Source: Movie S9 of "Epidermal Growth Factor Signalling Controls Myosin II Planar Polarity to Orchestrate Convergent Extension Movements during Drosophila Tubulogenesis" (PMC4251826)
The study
The authors film the embryonic renal (Malpighian) tubules of Drosophila during the hours in which these short, single-layered epithelial tubes lengthen and narrow. They study how the tubule cells behave, and test the roles of EGF signalling and of the motor protein Myosin II.

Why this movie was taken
It is part of the basic description of Myosin II in control tubules. It shows a live stage 14 embryo, sqhAX3; sqh-Sqh::GFP; sqh-Sqh::GFP: the tagged Myosin II light chain (Sqh::GFP, white) replaces the missing endogenous one. There is no separate membrane marker. Single panel, confocal, basal surface of about 10 cells in the distal region of an anterior tubule. Embryo anterior is left, dorsal is up; in the related still figure the distal end of the tubule is to the right. An arrow at 1:28 min marks a cell enlarged in another movie. The printed clock runs from 00:00 to 19:52 min; frames are about 8 s apart (inferred from clock and frame count). Scale bar 5 µm.

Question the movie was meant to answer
Where is Myosin II in the basal cortex of the tubule cells, and does its distribution change over time?

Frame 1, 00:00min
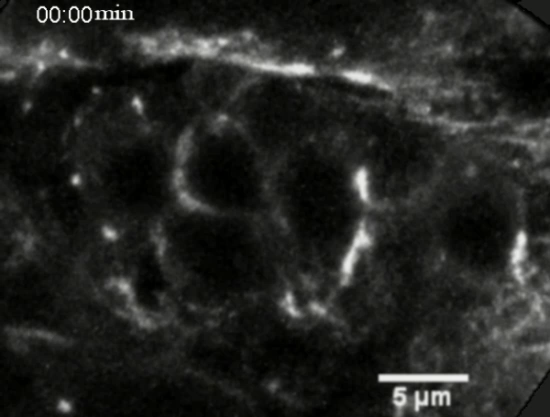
The anterior renal tubule is a tube one cell thick, with apical surfaces facing the lumen and basal surfaces, filmed here, facing outward. At this stage it lengthens and narrows mainly because its cells exchange neighbours, so fewer lie around the circumference and more along the axis. Myosin II motors assemble into filaments that pull on cortical actin, and where they gather indicates where a cell could contract. Sqh::GFP is the only light chain present, so its signal reports the working motor, although brightness alone does not measure force. The film asks whether basal Myosin II is evenly spread or biased to one side, and whether it is steady or comes and goes.

At the start, Myosin II is already uneven. One cell carries a broad crescent along its proximal edge, curving around a dark centre, while its distal edge is much weaker. Farther distally, shorter, denser accumulations line cell borders; without a membrane marker, I cannot tell which of the two abutting cells owns them. Other cells have only small foci or faint outlines, so neighbours differ, perhaps because they are at different moments of a cycle. The intense band along the dorsal margin probably belongs at least partly to adjacent tissue. One frame cannot show dynamics.

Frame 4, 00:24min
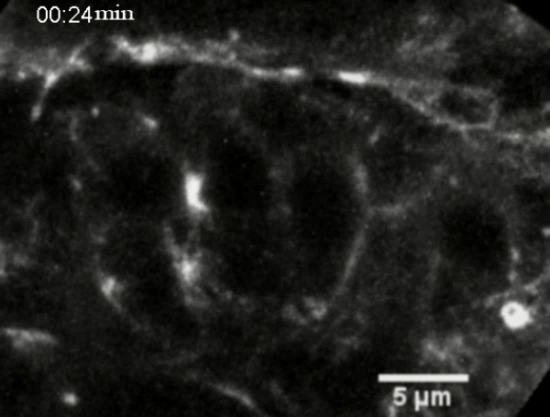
Basal Myosin II is pulsatile: within 24 seconds one pool condenses while another disperses. In the cell with the proximal crescent, the arc of about 5 µm shortens to a dense patch roughly half that length, still on the proximal side and shifted slightly distally. This probably reflects motor filaments drawing the actin network and each other together, perhaps with new recruitment. The shift could mean the proximal edge is being pulled inward, but without a membrane marker I can't confirm that the cell surface shrinks.

Its ventral neighbour also gains Myosin II along its proximal side, while the two distal border accumulations fade to thin lines, mostly after the first 8 seconds, as their filaments probably disassemble or disperse. These opposite changes argue against bleaching or a uniform focus shift, and support the earlier idea that neighbours are at different phases of a cycle, though no repeat has been seen yet. A bright ring also forms at the distal ventral edge; its identity is unclear.

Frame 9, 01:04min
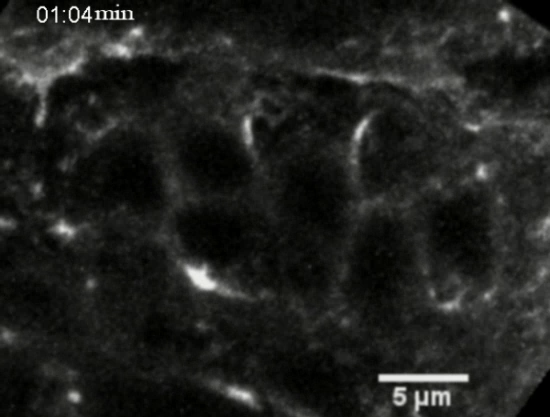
Basal Myosin II completes the decline of one pulse while its neighbour's continues. The dense patch in the first cell persists until about 00:40, then breaks down within 16 seconds to a faint border, so the pool went from crescent to patch to near-absence in about a minute. Its ventral neighbour's loose cluster instead compacts into an intense proximal-ventral wedge, with a tail running distally along the edge. The two cells are therefore out of phase by some tens of seconds. Filament disassembly, probably after light-chain dephosphorylation, could explain the loss.

From 00:48, two arcs strengthen in dorsal cells. The more distal one curves around the proximal side of a cell, fitting a proximal bias, though ownership of both remains uncertain. Cell outlines also change a little, but a small focus shift could contribute, so I cannot read contraction from them. The distal ventral ring shrinks to a spot and disappears, so it was transient, but its identity remains unknown.

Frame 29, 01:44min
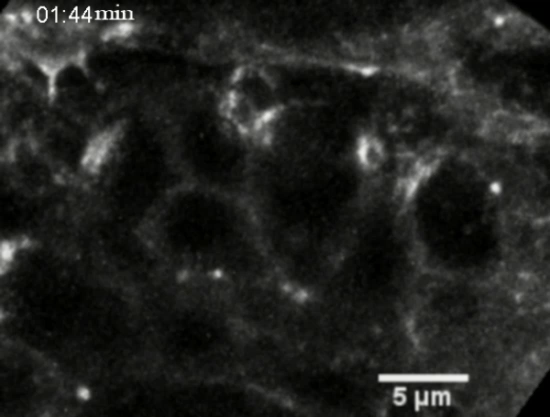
A new Myosin II pulse builds in the arrowed cell as the ventral neighbour's ends. The arrowed cell has only a faint proximal-dorsal line at 01:04, a compact patch by 01:28, and by 01:44 a broader, streaked band about 3 µm long on that side. The streaks probably reflect motors aligned on actin bundles. Meanwhile the ventral wedge thins to a line, then to a few spots, so that pool also lasts only about a minute.

The most distal large cell loses its ventral arc while Myosin II gathers at its proximal-dorsal edge, more likely by local disassembly and new assembly than by travel of one pool. With the arrowed cell, this strengthens the case for a proximal bias.

The two dorsal arcs become rings, one about 3–4 µm across, the other under 2 µm. These may be Myosin II closing around small surface patches or retracting protrusions; without a membrane marker I can't tell. No cell has yet clearly repeated a pulse.

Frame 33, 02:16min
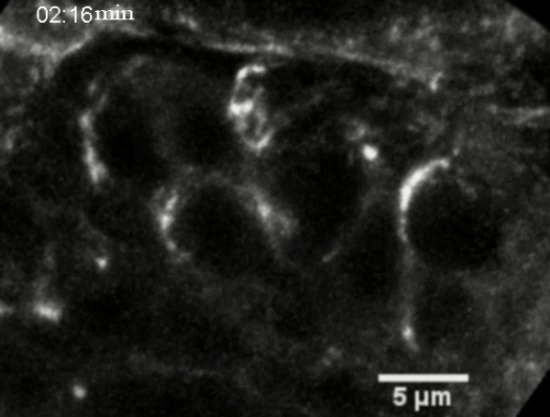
Three neighbouring cells now hold Myosin II along their proximal edges at once, the strongest support so far for a polarized basal pool. In the arrowed cell, the streaked band narrows by 02:08 into a beaded line about 4 µm long, so its motors reorganize along the edge rather than condensing into a patch. In the most distal large cell, the broad patch becomes a smooth, thin proximal arc. The central cell builds a proximal crescent from almost nothing in about 30 seconds. This is the cell whose ventral wedge had shrunk to spots by 01:44, so it is the first clear repeat pulse: its proximal edge rested for well under a minute. Its distal border also gains Myosin II, but the next cell's proximal side could own that signal.

Timing remains local: the most proximal patch peaks around 01:52–02:00, then shrinks as the crescent grows. The smaller dorsal ring collapses to a dot by 02:16, and the larger one narrows to an elongated loop, consistent with actomyosin closing in, though what it encloses remains unclear.

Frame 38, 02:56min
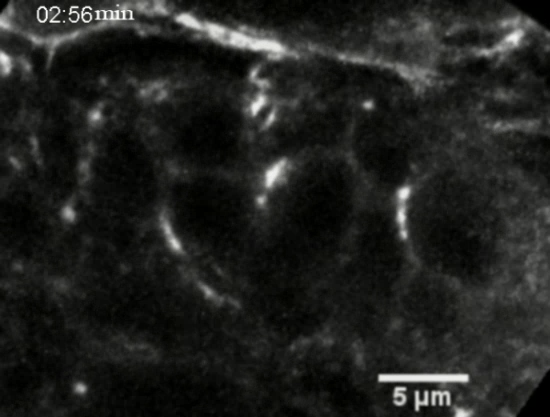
Four cells now show successive phases of the same proximal pulse. The arrowed cell's line breaks into faint spots, so that pool lasts about 90 seconds. The most distal large cell's curved arc shortens to a dense bar by about 02:40, then beads and weakens, while its ventral extension fades. The central cell's crescent condenses until 02:40, then thins as Myosin II extends along the proximal-ventral edge. Its motors are probably being lost dorsally and assembled ventrally, though sliding of the network could contribute.

The pool on the central cell's distal border compacts near a three-cell junction, and by 02:40–02:48 its streaks fan over the next cell's basal face. That pool therefore probably belongs to the next cell's proximal side, which strengthens the proximal bias.

The larger dorsal loop does not keep closing as I suggested: it splits into near-parallel streaks and fragments, more like a bundled network coming apart. Fainter outlines also become clearer, perhaps from a small focus shift, so I cannot infer contraction.

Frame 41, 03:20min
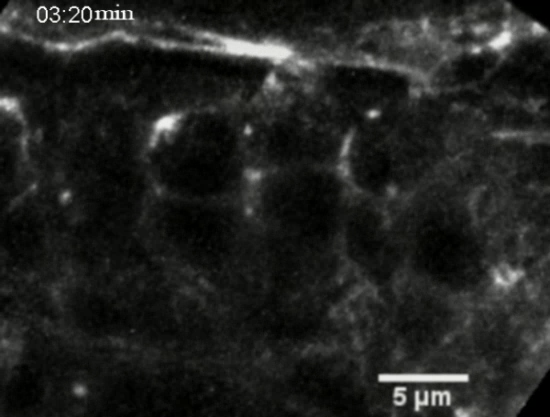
The proximal Myosin II pulse now passes to other cells as the previous set ends. The central cell's crescent thins into spots and is almost gone by 03:12, the most distal large cell's bar fades over the same seconds, and the next cell's dense pool shrinks to two weak foci, so their filaments have probably disassembled. Meanwhile the central cell's dorsal neighbour gathers a diffuse haze into a dense hook at its proximal-dorsal corner, and a smaller dorsal cell farther distally builds a proximal arc from 03:12. Gain beside loss argues against a general focus change. The dorsal neighbour is the cell whose crescent opened the movie, so this is its second pulse on the same side, starting about three minutes after the first was seen and after some two minutes with almost no motors there.

Myosin II also gathers beyond the most distal large cell's distal-ventral edge, though the adjoining cell's proximal side could own it. An arc at the proximal edge of the field seems to lie on a cell's distal-dorsal side, a possible exception to the bias. The dorsal fragments disperse, leaving mainly two small foci.

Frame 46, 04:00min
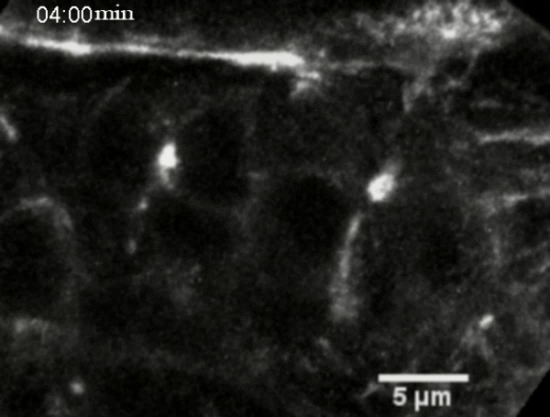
Two basal Myosin II pools contract into dense patches while a new one assembles beside them. In the central cell's dorsal neighbour, the hook compacts and shifts about 1.5–2 µm ventrally along the proximal side, repeating the arc-to-patch sequence that opened the movie. A thin beaded trail appears ventral to it, along the central cell's proximal edge.

The smaller dorsal cell's arc shortens by 03:36, loosens into a fan over the basal face at 03:44, then gathers by 04:00 into a patch about 2 µm farther distally. The cell's dark centre disappears meanwhile. Its basal surface may be contracting, or the network may be sweeping across it; without a membrane marker I can't separate these.

Ventral to this, haze from 03:28 organizes into a streaked band nearly 6 µm long, probably on the proximal side of the cell distal to that border. A fainter arc on the distal-dorsal side of a proximal cell adds another possible exception, so the bias may not be absolute.

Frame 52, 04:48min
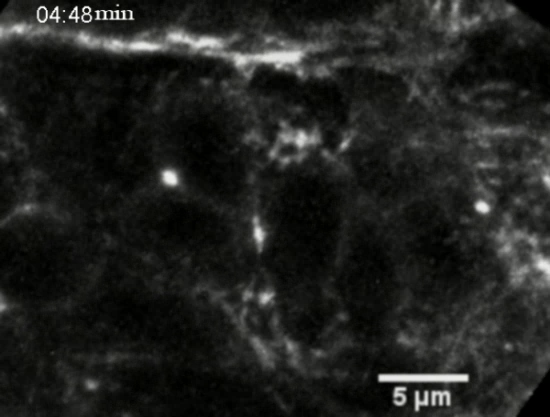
Basal Myosin II hands over again: two pools end while new ones assemble around the cell proximal to the long band. The band tightens from a broad streak into a thin cable by 04:16, then shortens and fades almost completely by 04:48, so bundling precedes loss here. The smaller dorsal cell's patch goes faster, shrinking to a trace by 04:24. In contrast, the dorsal neighbour's pool condenses to a spot about 1 µm wide, still dense roughly 90 seconds after its hook formed, so pool lifetimes vary.

Along the border distal to the central cell, a faint line at 04:32 gathers into a spindle about 2 µm long. If the cell on its distal side owns it, as at 02:48, this is probably that cell's second proximal pulse, about two minutes later. An oblique cable ventral to it peaks around 04:32–04:40, then frays, while an open meshwork forms dorsally. Neither is clearly proximal, so the bias coexists with other basal networks. A faint ring at the band's ventral end comes and goes, its identity unclear.

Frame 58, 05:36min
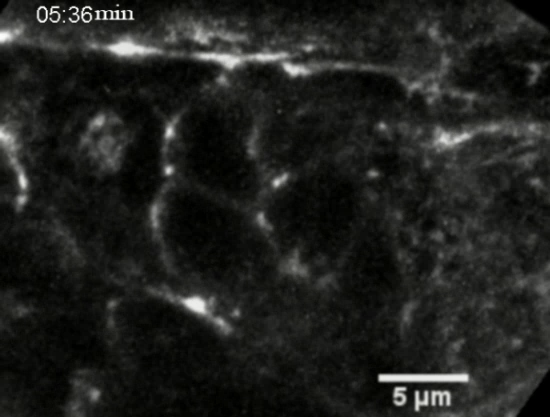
The central cell starts another proximal pulse while its distal neighbour's breaks up. Its proximal edge holds only haze at 05:20, but carries a thin arc about 4–5 µm long by 05:36, its third, roughly three minutes after the crescent at 02:16. Other borders also sharpen, so focus may contribute. The dorsal neighbour's old spot shrinks to a small focus where these two cells meet the arrowed cell, and a new beaded line extends dorsally from it along the dorsal neighbour's proximal edge.

The distal neighbour's spindle peaks around 05:04, then loosens into loops and separate foci, so this pool disperses without first condensing to a dot. Ventral to the central cell, haze becomes a 5 µm arc by 05:12 and a dense patch by 05:20. It curves around the dorsal side of a ventral cell, so it may not be proximal.

The open dorsal meshwork gives way to a border line. From 05:12 the arrowed cell, quiet since about 03:10, rebuilds Myosin II as a rounded meshwork about 3 µm across on the proximal half of its basal face, so a new load need not begin as a line at the edge.

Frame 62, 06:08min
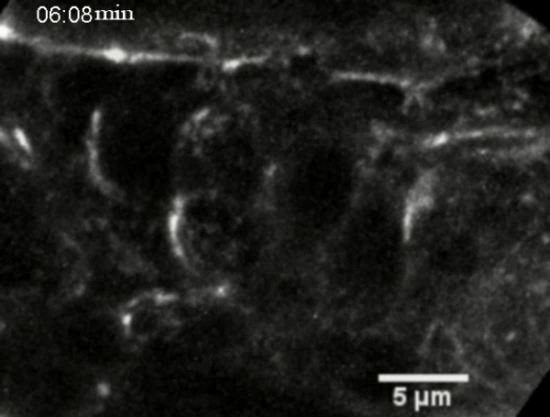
Proximal Myosin II pulses now overlap in several cells but take different forms. The central cell's thin arc thickens and shortens to about 3–4 µm while shifting roughly 1 µm distally, as a contracting network would. Its dorsal neighbour's beaded line instead gathers into one dense focus by 05:52, then opens into a loose meshwork over the proximal-dorsal basal face by 06:08, so its filaments are probably spreading and disassembling.

In the arrowed cell the order is reversed: a proximal arc appears beside the basal meshwork at 05:44 and extends to about 5 µm as the meshwork fades and the cell's centre turns dark. Motors could have been drawn out to the edge or newly assembled there. This is the cell's second proximal pulse, about four minutes after the first. Farther distally, haze organizes from 05:52 into a wedge along what is probably another cell's proximal side.

The distal neighbour's foci fade to a trace. The ventral patch disperses by 05:52, leaving a weaker, spotted line around the ventral cell's dorsal-proximal side.

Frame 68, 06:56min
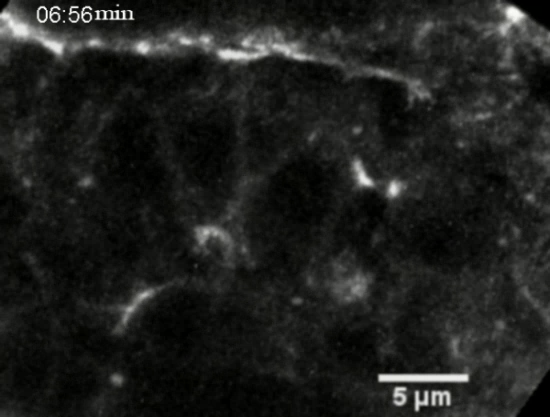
Several basal Myosin II pools now condense, and their fates diverge. In the arrowed cell, the 5 µm proximal arc contracts into a dense spot with a smaller one ventral to it by 06:32, and both are nearly gone by 06:56, so loss follows compaction within a minute. The central cell's arc instead loosens into a meshwork across its basal face by 06:24–06:32, gathers into a patch, then thins to a small hook about 2 µm distal to the original arc. Faint borders of the dorsal cells converge on this patch, suggesting the central cell's basal surface is narrowing, although focus also shifts and there is no membrane marker.

Farther distally, the wedge condenses to a spot by 06:40 while nearby haze becomes a short bar. The gap between them closes from nearly 4 to about 2 µm, probably by contraction of connected cortex.

The ventral cell's spotted line re-forms as a smooth dorsal-proximal arc, so its pool now looks more proximally biased than the patch at 05:36 did. A diffuse patch also gathers ventrally, with no clear edge.

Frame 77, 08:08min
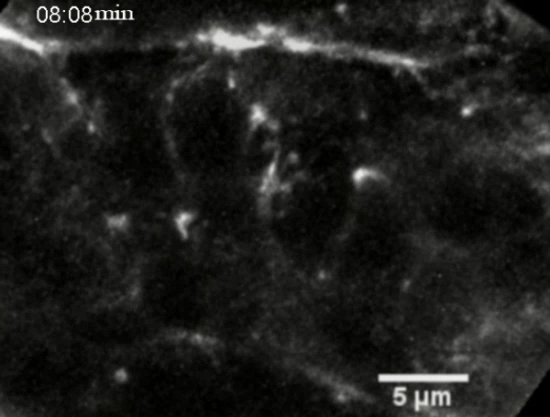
Myosin II replaces one set of basal pools with another, mostly at proximal edges. The distal bar and spot that were converging disperse by 07:20 into weak strands, so their approach does not end in one stable pool. Within about 16 seconds Myosin II reassembles near there as a hooked arc around a cell's proximal-dorsal side. It condenses dorsally by 07:52, then weakens, so cortex can rearm quickly after losing motors.

Dorsal and distal to the central cell, two pools build along one proximal border, the dorsal one from 07:12 and the ventral one from 07:36, joined by faint strands that reach onto the basal face. Their separation drops from about 5 to 4 µm by 08:08 as the ventral pool shifts distally and dorsally, probably because a connected actin network contracts. One cell or two neighbours could own them.

The central cell's hook and the ventral cell's arc fade by 07:36. By 07:28 a dark face reappears below the dorsal neighbour under an arched border, and from 07:36 a compact patch forms on its proximal side. This is probably the central cell widening again and starting a fourth pulse about two minutes after its third, though a focus shift could help restore the outline.

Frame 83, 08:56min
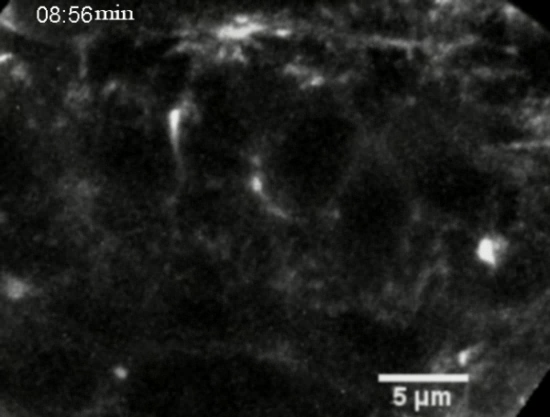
Proximal Myosin II contracts in two dorsal cells as neighbouring pools end. In the more proximal one, the central cell's dorsal neighbour, a faint outline gains motors on its proximal-dorsal side by 08:16, condenses into a dense patch by 08:24, then shifts about 1 µm ventrally with a tail along the edge. The same edge therefore reloads after nearly two quiet minutes, its fourth pulse since the movie began. The network is probably contracting along the edge, though new assembly could also move its peak.

Of the two linked pools, the dorsal one fades by 08:24 as the ventral one compacts, so they do not simply converge; some motors may be drawn in while others disassemble. The ventral pool then stretches into a thinning arc about 4 µm long around the proximal-ventral side of the cell distal to it, making that cell its likely owner. The earlier hooked arc disperses by 08:24.

Near the distal-ventral region, a ring about 2 µm across appears by 08:32–08:40 and collapses into a dense patch by 08:56, resembling contractile closure; what it encloses is unknown. The dorsal band's weakening may reflect a focus shift.

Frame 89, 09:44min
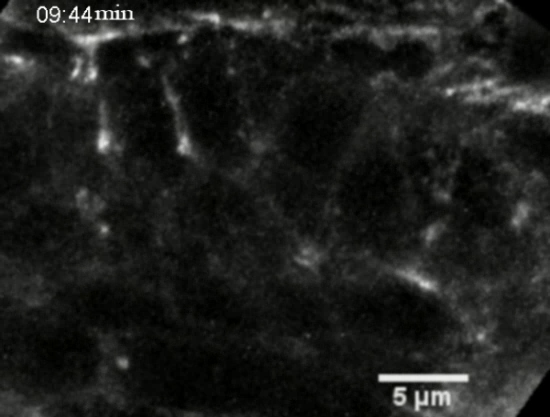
Myosin II contracts along dorsal cell borders while a distal pool runs down. The dense patch left by the collapsed ring shrinks to a spot, shifts about 1 µm dorsally, breaks up by 09:28 and is gone by 09:44, so closure ends in loss of motors, probably by filament disassembly.

In the central cell's dorsal neighbour, the pool compacts into a short bar by 09:20, moves about 1.5 µm ventrally, then weakens as a thin beaded line appears dorsal to it. Its tail has switched sides, which fits a pool travelling along the edge, with new assembly behind it. From 09:12 a second line builds one border more proximally and also ends in a ventral focus. This is the proximal edge of the arrowed cell, which starts another pulse about four minutes after its previous one began. Two adjacent cells thus carry the same proximal line and focus, the more proximal one later.

Farther distally, haze becomes a streak by 09:12 and fades by 09:44. It briefly reaches toward a new cable about 3.5 µm long on a ventral cell's dorsal-distal side. The cable's owner is unclear, so it may be another exception to the bias. The distal cell's arc disperses within about 16 seconds.

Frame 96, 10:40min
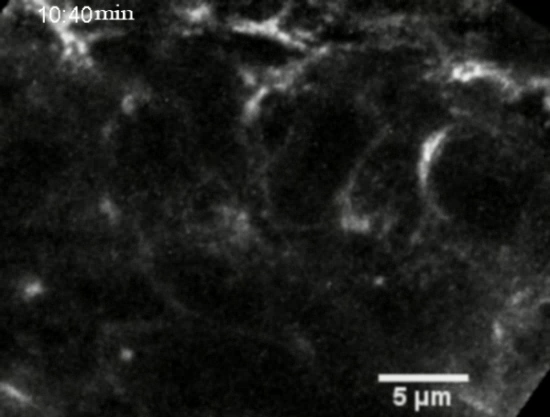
A distal cell assembles a new proximal Myosin II pulse as the dorsal pulses run down. At 10:00 its motors form only diffuse haze; by 10:16 they make a loose meshwork on the proximal-dorsal basal face, which thickens and then tightens by 10:40 into a smooth crescent about 3.5 µm long, with a faint ventral tail. The motors are probably drawing a loose actin network together and out to the cell edge, so here the crescent is the product of compaction, not its start. Because the crescent curves around this cell's dark centre, ownership is fairly secure and supports the proximal bias.

The cell just proximal holds a ventral-proximal patch joined to a thin proximal arc, and a more dorsal cell gains a hook from 10:24, although adjacent tissue may contribute. A weaker meshwork also spreads over the dark face at the central cell's position from 10:16.

The two dorsal lines end differently. The dorsal neighbour's smooths into an arc around its proximal side, then fades by 10:24. The arrowed cell's shrinks to a spot and fades while a streak of 3–4 µm forms on its proximal-ventral side by 10:08 and weakens by 10:40. The ventral cable vanishes by 10:00, perhaps partly through a focus shift.

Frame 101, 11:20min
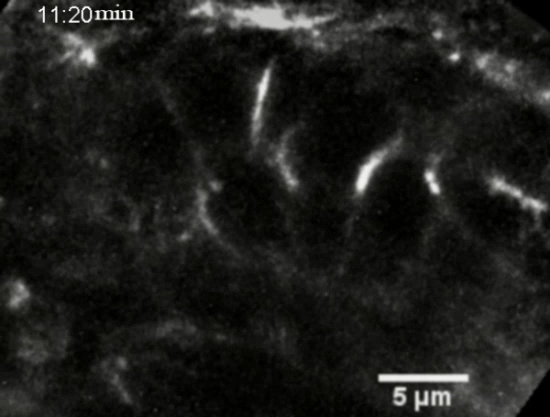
Several neighbouring cells now carry proximal Myosin II together, in a row along the tubule, while the distal cell's pulse passes its peak. Its crescent tightens from about 3.5 µm to a 1.5 µm bar, shifts ventrally and splits into two foci by 11:20. From 10:56 its ventral tail extends distally, then separates into a streak that moves about 2 µm dorsally. The basal surface between them may be narrowing, but the streak could belong to a more ventral cell.

The cell just proximal does the reverse of arc-to-patch: its ventral patch sharpens by 10:56, then motors fill the edge dorsally into a thick crescent nearly 4 µm long, probably through local assembly. The dorsal cell's hook bundles into a straight cable of about 4 µm, now separate from the dorsal band, so adjacent tissue is a less likely source than I suggested. Ventral to it a meshwork becomes a second arc. From 11:04 the meshwork at the central cell's position also gathers into an arc, on the proximal side of a rounded dark face just ventral to the dorsal neighbour. This is probably the central cell pulsing again. Deformation and a small focus shift may both alter the outlines.

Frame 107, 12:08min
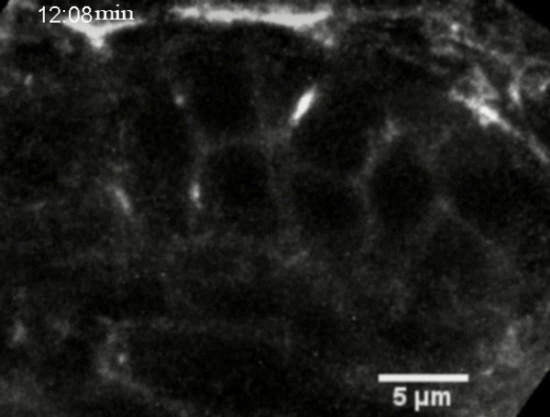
The row of proximal Myosin II pulses runs down, with pools ending from distal to proximal. The distal cell's foci vanish by 11:44. The next cell's thick crescent retracts from its ventral end into a dense dorsal patch by 11:44, then disperses to a faint outline by 12:00, probably as filaments disassemble after compacting. More proximally, an arc condenses by 11:44 at its ventral end, on the proximal side of the rounded, probably central, cell, and fades to a small spot. A new streak forms one border further proximally from about 11:36, on the arrowed cell's proximal edge, roughly two and a half minutes after its last pulse began.

In contrast, the second dorsal arc persists, tightening into a bar about 2 µm long and shifting roughly 3 µm dorsally along its cell's proximal edge as the neighbouring cable frays away. The network could be sliding, or assembling dorsally while it is lost ventrally.

The distal streak keeps moving dorsally until it meets the dorsal-margin network, so adjacent tissue may own it, weakening my suggestion of basal narrowing. Faint borders sharpen all round several cells, perhaps partly through refocusing.

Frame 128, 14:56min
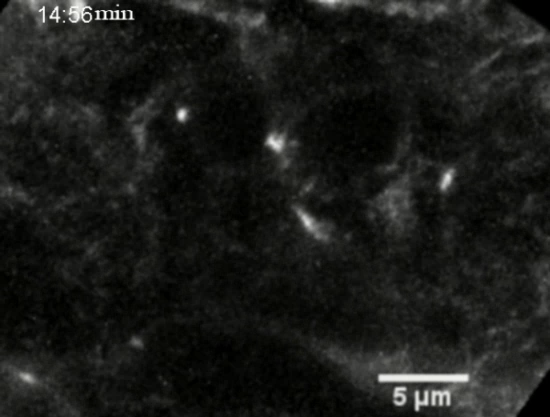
Basal Myosin II passes through a lull, then re-forms along proximal edges in at least three cells. The bar from 12:08 disperses by 12:40, and until about 13:28 cells carry mainly faint outlines and short-lived pools. The dorsal band also dims, so focus may contribute, but the later strong pools argue against bleaching.

By 14:00 the same dorsal cell has a proximal-dorsal arc, a repeat pulse about two minutes later. By 14:56 this pool is a compact patch about 3 µm farther ventrally along the edge, opposite to its previous shift, so travel has no fixed direction. The network could be sliding or reassembling ventrally.

A distal hook becomes a line along its cell's proximal side, then shortens to about 1.3 µm, while a ventral cell's proximal-ventral arc of about 4 µm shortens to a 2–2.5 µm streak. Between them, Myosin II gathers over a basal face whose dark centre is lost, possibly as that surface contracts; focus could also explain this.

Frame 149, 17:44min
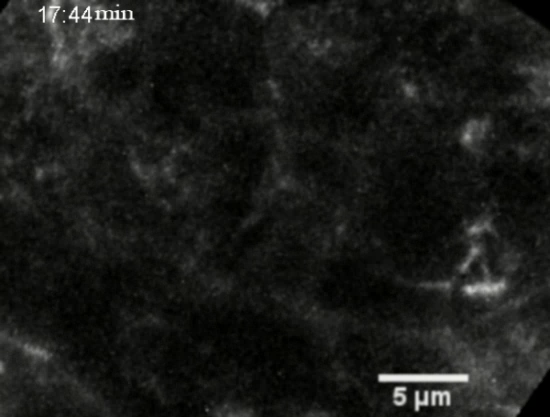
Neighbouring cells load Myosin II together along their proximal edges, and most of these pools then condense and disappear. Distally, the haze that had covered one basal face gathers by 15:28 into a dense bar about 2.5 µm long on the proximal-dorsal side of that cell, and its dark centre returns. This is the meshwork-to-edge sequence seen at 10:16–10:40, so a basal network may be drawn to the edge, or lost centrally as the edge assembles. Over the same time the dorsal cell's patch loosens and a thin arc of roughly 6 µm forms along the arrowed cell's proximal side. By 15:52 near-parallel lines mark four successive borders along the tubule, mostly curving around the proximal sides of dark cell centres, the clearest row of polarized edges so far.

By 16:24 the brightest line, about 3 µm long, shortens to under 2 µm and the next one proximally becomes a dense patch, while the distal bar fades. The gap between these two pools closes from about 6 to 4 µm, so the basal surface between them may be narrowing, though their peaks could shift without it. Both are nearly gone by 17:12, probably through filament disassembly.

By 17:44 only faint borders remain there, but distal-ventrally Myosin II forms a bar along the tubule axis with oblique struts. This is not a proximal crescent, and adjacent tissue could own it.

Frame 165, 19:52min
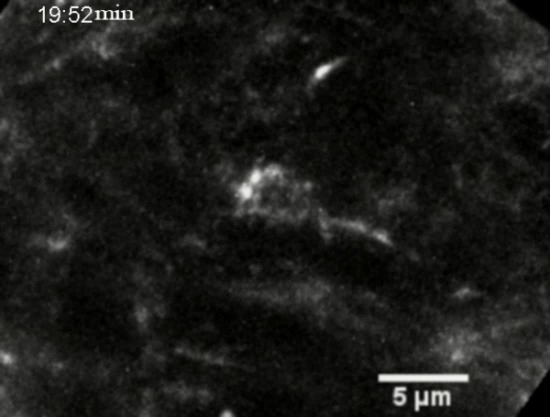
Basal Myosin II ends the movie with another handover, rebuilding proximally as the distal-ventral pool disappears. By 18:08 that pool's bar and struts tighten into a dense patch with strands running dorsally along a large dark cell's distal border. It therefore fits a tubule-cell border, perhaps the next cell's proximal side, better than the adjacent tissue I suggested. It fades after 18:24 and is gone by 19:12.

From about 18:32, while that patch is still dense, separate streaks and foci assemble along the large cell's proximal and proximal-ventral sides. By 19:28 they sharpen, with a beaded line extending distally and an arc beside them. The arc then opens into a meshwork about 4 µm wide, densest proximally, while the dorsal focus becomes a short streak; their owners are uncertain.

Over 20 minutes, basal Myosin II is pulsatile and proximally biased, with exceptions. Repeated local pulling probably helps cells exchange neighbours, but the movie shows no clear exchange.

